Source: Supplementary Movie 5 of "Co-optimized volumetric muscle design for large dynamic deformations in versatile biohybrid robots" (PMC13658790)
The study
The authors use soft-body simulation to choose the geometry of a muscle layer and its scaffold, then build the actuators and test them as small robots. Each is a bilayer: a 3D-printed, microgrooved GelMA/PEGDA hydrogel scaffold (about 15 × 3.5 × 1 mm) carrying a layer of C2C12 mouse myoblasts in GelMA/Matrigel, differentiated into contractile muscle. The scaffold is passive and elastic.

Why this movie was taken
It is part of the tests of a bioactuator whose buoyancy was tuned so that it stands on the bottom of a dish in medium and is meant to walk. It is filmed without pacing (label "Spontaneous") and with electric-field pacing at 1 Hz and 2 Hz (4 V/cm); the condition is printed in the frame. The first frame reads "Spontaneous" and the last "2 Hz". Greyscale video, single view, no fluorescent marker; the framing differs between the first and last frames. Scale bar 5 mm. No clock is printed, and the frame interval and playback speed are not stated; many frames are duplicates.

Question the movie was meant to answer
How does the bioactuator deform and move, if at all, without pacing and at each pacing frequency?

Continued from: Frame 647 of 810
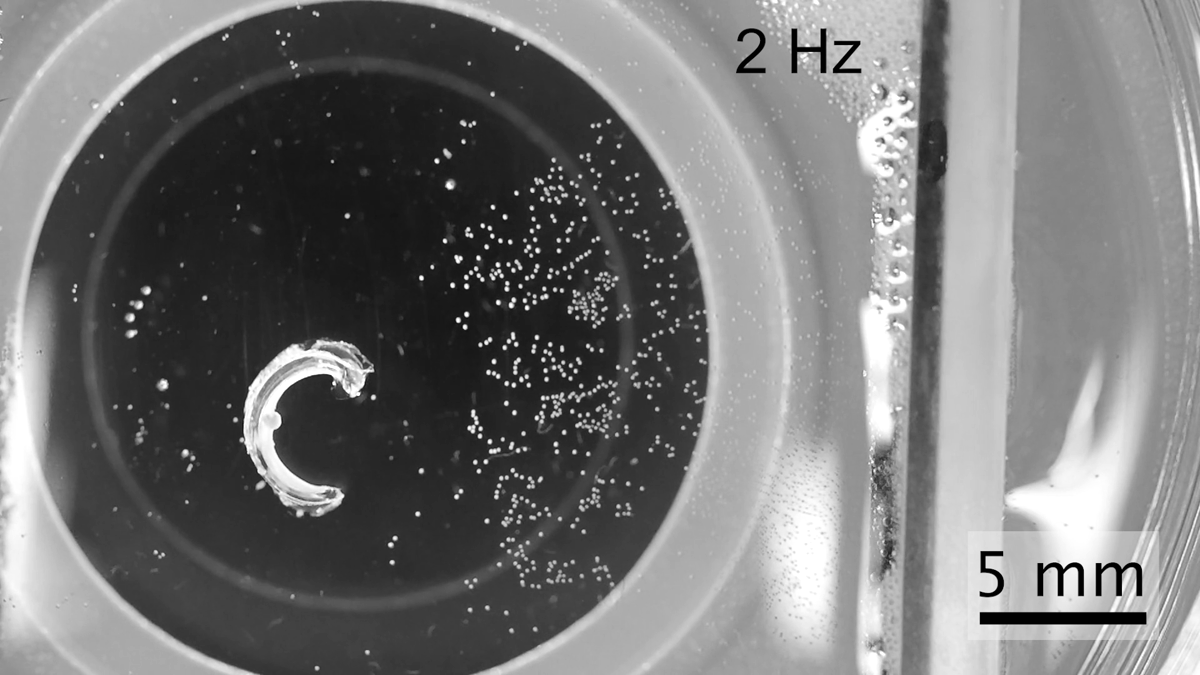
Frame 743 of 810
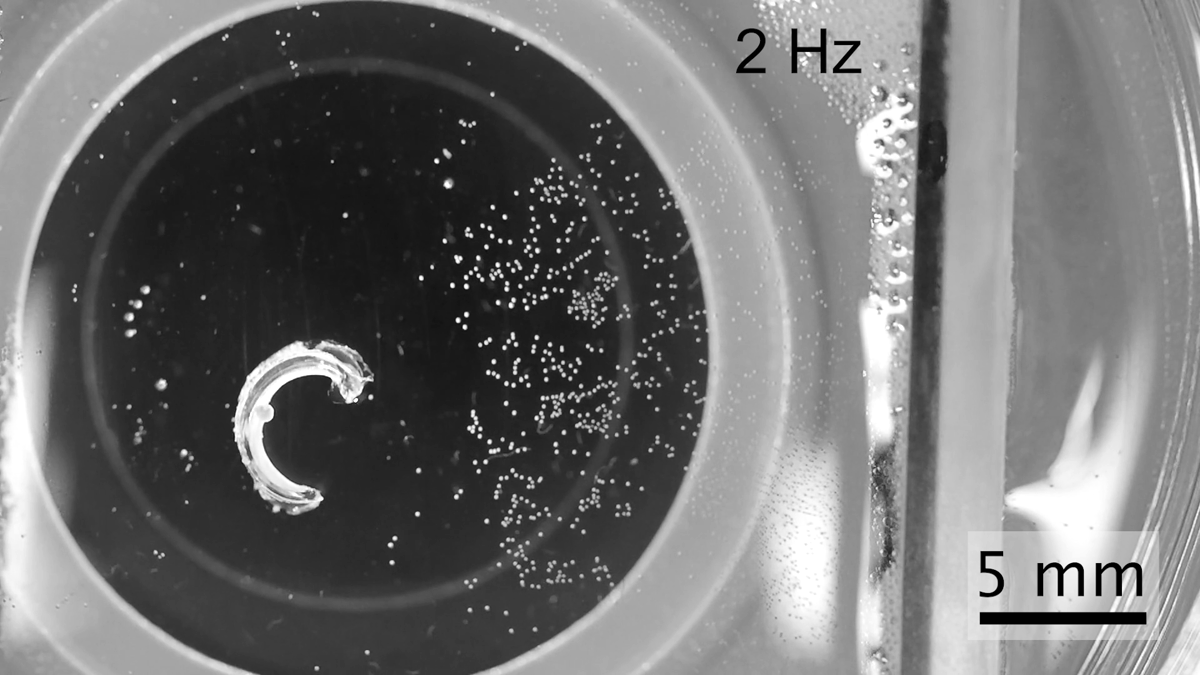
Each expected 2 Hz pulse continues to be matched by one deep twitch. Eight more follow at the same 12.5-frame spacing, none is missed, and no extra twitch appears in the rests. Such reliable following is better than that of single C2C12 myotubes stimulated by light, only about 40% of which kept up with 2 Hz (PMC10640616); a pooled, mechanically coupled sheet can hide failures of individual myotubes. The gap between the ends still closes from about 3.4 to 2.1 mm and reopens fully, so neither fatigue nor accumulating tension is visible.

Between open postures the long arm's tip advances about 0.5 mm and the arch about 0.2 mm, with the frayed end shifting about 0.2 mm. The tip hardly moves while the strip rests open, which argues against drift.

Each twitch is worth about 0.07 mm at the tip, the same as at 1 Hz, but twitches are now sparser, so travel per frame is lower. The likely limit is poor conversion of strokes into steps: the high-drag end makes the body pivot rather than walk, and recoil takes back most of each stroke.

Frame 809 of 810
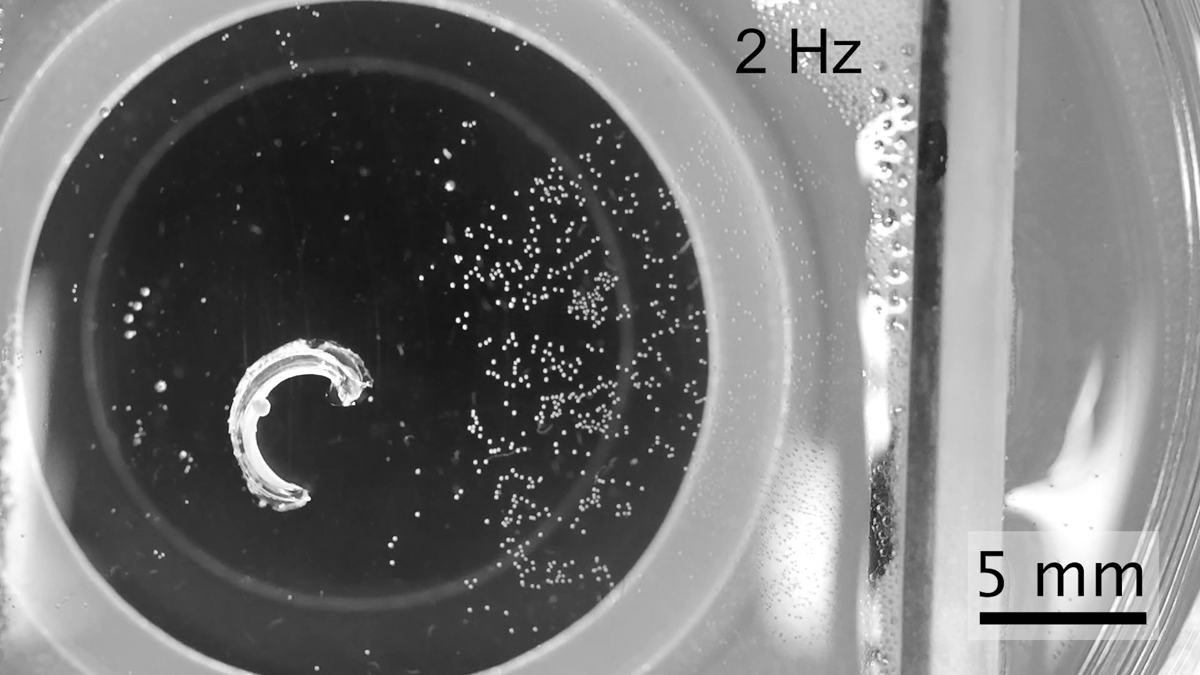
One-for-one twitching at the 2 Hz spacing continues to the end, with five more contractions of undiminished depth. The gap still falls from about 3.4 to 2.1 mm and recovers each time, so about 21 successive twitches in this clip show no visible fatigue. A twitch closes and reopens the strip within about four frames, so sampled half-closed postures are different phases of separate twitches, not one slow contraction.

The frayed end slides inward by about half a millimetre and back with each closure, so it is a high-drag pivot rather than a fixed anchor.

The strip turns another 5°: the long arm's tip advances about 0.4 mm and the arch 0.2 mm, almost entirely across the twitches. Across the movie, bending is deep in all three conditions and each twitch leaves a small, one-way remainder. That remainder adds up to slow pivoting rather than walking. Faster pacing brings no gain, because the paced muscle twitches less often than it did unpaced, if playback speed is the same throughout.

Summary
Fused C2C12 myotubes pull on one face of an elastic hydrogel, so each twitch deepens the strip's curl and scaffold recoil reopens it. Unpaced (frames 49–305), the muscle twitched about 36 times, every 7.2 frames, while the body turned about 25°. At 1 Hz (307–549) about 29 twitches were sampled, three per 25 frames: one recurred at a fixed 25-frame interval and two between were less evenly timed; the body turned about 30°. At 2 Hz (551–809) there were 21 twitches, exactly one every 12.5 frames, and a turn of about 23°. The gap between the ends closed by about 1.4 mm and recovered in every condition, with no fatigue or sustained tension. The turn was clockwise in all three clips. The large shifts between clips are not walking.

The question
Answered for deformation and movement, with timing resting on one assumption. No clock is printed, but 1 Hz and 2 Hz cycles last 25 and 12.5 frames in the paper's companion movies. At that speed the strip beats about 3.5 times a second unpaced, three times under 1 Hz (one pulse-locked twitch plus two of its own, probably) and twice under 2 Hz, as one twitch per pulse predicts. Pacing thus imposed timing and did not raise the beat count. The long arm's tip travelled about 1.8 mm unpaced, 2.0 mm at 1 Hz and 1.4 mm at 2 Hz, or about 0.05, 0.07 and 0.07 mm per twitch. At least nine tenths of that travel fell across twitches and almost none in the open rests, so the strokes drive it and drift within clips is small. It is slow pivoting about the frayed end, not straight walking. The strip lies with its bend largely parallel to the dish floor, whereas the paper's pillar-rounding walker, filmed from the side, stands upright on its two ends.

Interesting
1. *Pacing tames a built-in rhythm.* The unpaced beat was regular, filled the gaps at 1 Hz and vanished at 2 Hz. Reset and suppression by pacing would explain this, but a change in the tissue between clips could too. C2C12 cultures range from strong spontaneous contraction (PMC7411013) to almost none (PMC10640616). Electrode bubbles grew in both paced clips and not in the unpaced one, so the field was probably off there, although bubbles already present suggest earlier pacing. Calcium imaging with a recorded pulse trace, return to no pacing after 2 Hz, and never-paced strips would test it; gap-junction or sodium-channel blockers would test how the myotubes are coordinated.

2. *Unequal ends.* The frayed, translucent end swings about 0.5 mm per twitch against about 0.9 mm for the long arm, and acts as a dragging pivot. It may carry less muscle, have a detached layer, or simply grip more. I am fairly sure of the asymmetry, not its cause. Staining for myosin along the strip, and trimming or swapping the ends, would help.

3. *Stable resting curl.* The open C stayed about 5 mm across throughout. It could reflect resting actomyosin tension, gel compaction or scaffold swelling; I cannot rank them firmly. Blebbistatin, then removal of the muscle layer, would separate them.

